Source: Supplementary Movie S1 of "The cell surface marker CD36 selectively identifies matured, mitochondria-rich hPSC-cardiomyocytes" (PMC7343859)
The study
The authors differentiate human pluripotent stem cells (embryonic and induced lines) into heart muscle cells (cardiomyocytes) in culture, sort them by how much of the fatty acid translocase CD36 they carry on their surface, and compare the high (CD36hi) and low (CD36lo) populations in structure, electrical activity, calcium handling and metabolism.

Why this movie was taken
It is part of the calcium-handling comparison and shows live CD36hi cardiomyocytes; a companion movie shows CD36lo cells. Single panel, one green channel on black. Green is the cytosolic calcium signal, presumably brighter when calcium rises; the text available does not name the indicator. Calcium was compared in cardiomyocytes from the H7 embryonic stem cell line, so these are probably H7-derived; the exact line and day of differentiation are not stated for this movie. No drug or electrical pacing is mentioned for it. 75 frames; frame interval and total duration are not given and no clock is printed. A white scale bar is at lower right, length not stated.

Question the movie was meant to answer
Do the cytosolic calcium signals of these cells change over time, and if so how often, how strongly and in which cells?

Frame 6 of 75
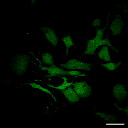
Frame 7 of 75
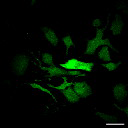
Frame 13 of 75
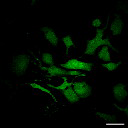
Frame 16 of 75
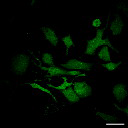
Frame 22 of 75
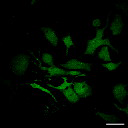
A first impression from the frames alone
One half of the cell ramps up before some beats and leads every upstroke. Seen in frames: calcium creeps up in the broad half before release, clearly by frames 22 and 36 and weakly or barely before the others, while the far half changes less. That half then reaches high calcium first. At frame 50 it had risen about fourfold against about two and a half times in the upper far half, each relative to its own rest, so thickness alone does not explain the lead. Established: late-diastolic store release can drive inward sodium-calcium exchange current and help pace a cell. Inference: a fixed subcellular site may act as this cell's pacemaker. The ramp's unequal strength suggests that it is helpful and not required, or that frames sample it at different phases.

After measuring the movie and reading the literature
Calcium creeps up at one cell end first
In one spontaneously beating human stem-cell-derived heart cell, calcium crept up at the same end before each of five beats and that end filled first in four of them, but the movie cannot say whether this end sets the beat, and part of the apparent lag elsewhere is probably the slower nucleus and the scanning of the image.

The question was whether one end of the main beating cell in the CD36hi movie warms up before it fires, and whether that end paces the cell. Pacing cannot be tested here: no voltage, no drug, no nuclear stain, unknown frame interval. What follows concerns one cell and five beats.

The warming up is seen. In the left cytoplasm calcium rose by 13, 18, 34, 8 and 17 % before the five beats, in five of five, and above every value in other regions (maximum 9.6 %) in four of five. It lasts more than one frame, 1.01, 1.18, 1.48 of rest over frames 34-36. In matched rows the upper far tip changed by -4, -13, -3, -6 and +9 %. Pixels picked from beats 1-2 also ramped more in beats 3-5.

The lead is narrower than "leads every upstroke". The left is ahead of the centre and the upper tip in five of five, also in unsaturated pixels. It is ahead of the lower tip in four of five, barely at frame 37. The lower-right edge is level with it at frames 7 and 50 and ahead at frame 65, when the whole lower edge lights up. Downward laser scanning probably explains that edge, since the left is ahead in seven of eight rows, but scan direction is inferred.

The "far half" is mixed. Its centre is bright at rest, has a low relative peak, rises late and decays slowest, which fits a nucleus. The reader's 4.65-fold against 2.43-fold at frame 50 probably compares cytoplasm with nucleus. The fairer comparison is the upper tip, 3.22-fold, which decays quickly and still lags.

The pattern does not repeat convincingly in CD36lo cells: a rise larger in the early region came before 3 of 30 beats, 0 of 19 in the two fast cells. The second active cell in this movie is too small to divide. Four intervals show no relation to ramp size.

The source paper's Fig. 1, S10 and S11 show whole-cell traces and averages only. The nearest paper opened reports a diastolic calcium rise during depolarisation in mouse stem-cell cardiomyocytes, but spatially homogeneous. What is left as new is a regional rise in one human cell. Three older papers that may show local initiation could not be opened.

Verdict: a real regional ramp in one cell, cause untested, a new case of a known kind. A fast line scan beside the nucleus with a voltage dye would decide.

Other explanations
1. Nucleus only: explains the centre; fails on the fast-decaying upper tip, which lags and mostly does not ramp. About 0.12 as sole cause, about 0.8 as a contributor.
2. Raster timing: lower rows are probably scanned later; explains the bright lower edge at frame 65 and some of it at frame 50. Cannot explain left-right contrast in the same rows or a multi-frame ramp. Scan direction is inferred; S2 row gradients are positive in cells 3 and 5, mixed in cell 1 and near zero in cell 8. About 0.08 as sole cause.
3. Saturation and thickness: lead over centre and upper tip survives in unsaturated pixels. About 0.05.
4. Movement or focus: shift 0.5-0.8 px, area change under 5 %. About 0.05.
5. Trigger from a neighbour: other regions stay within 9.6 %; an electrical input without calcium change is not excluded. About 0.03.
6. Chance pattern in one cell: about 0.07; held-out test and matched rows speak against it, S2 counts speak for caution.
Within the best explanation, voltage-first and calcium-first are about equally likely.

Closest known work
PMC3883750 (passages opened), the nearest: mouse embryonic stem-cell cardiomyocytes, Fluo-4 with action potentials; calcium rises in the late diastolic depolarisation. Same: slow pre-beat rise. Differs: they report it as spatially homogeneous; here it is regional, in one cell. That difference is all that is left as new.
PMC13466060 (passages opened): local calcium releases couple the two clocks in human iPSC cardiomyocytes; the passages read do not show a fixed region.
PMC3069979 (passages opened): cell-wide rhythmic transients in human iPSC cardiomyocytes, line scans avoiding nuclei; no fixed lead region in the passages read.
PMC6373492 (passages opened): nuclear transient delayed and slower to decay in rat ventricular cells; matches the centre of this cell.
PMC6042741 (keyword passages only): abstract says store release contributes to automaticity via the exchanger.
PMC2671137 (abstract only): local control of release in human ESC cardiomyocytes.
PMC2151640, PMC2170837, PMC1087245: could not be opened; the likeliest prior descriptions of local initiation.

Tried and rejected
Repeated frames: none. Saturation as the cause: rejected for centre and upper tip. Circular choice of regions: held-out test passes. Raster as sole cause: same-row contrasts remain. Nucleus as sole cause: upper tip speaks against it. Shift: small. Ramp against interval: four values, no trend. Correction to my first draft: S2 beats tested in a check were 11, not nine, and three, not two, met the criterion; with the 19 added in a check the count is 3 of 30. The round-cell box of a check was misplaced; a check measured it correctly.

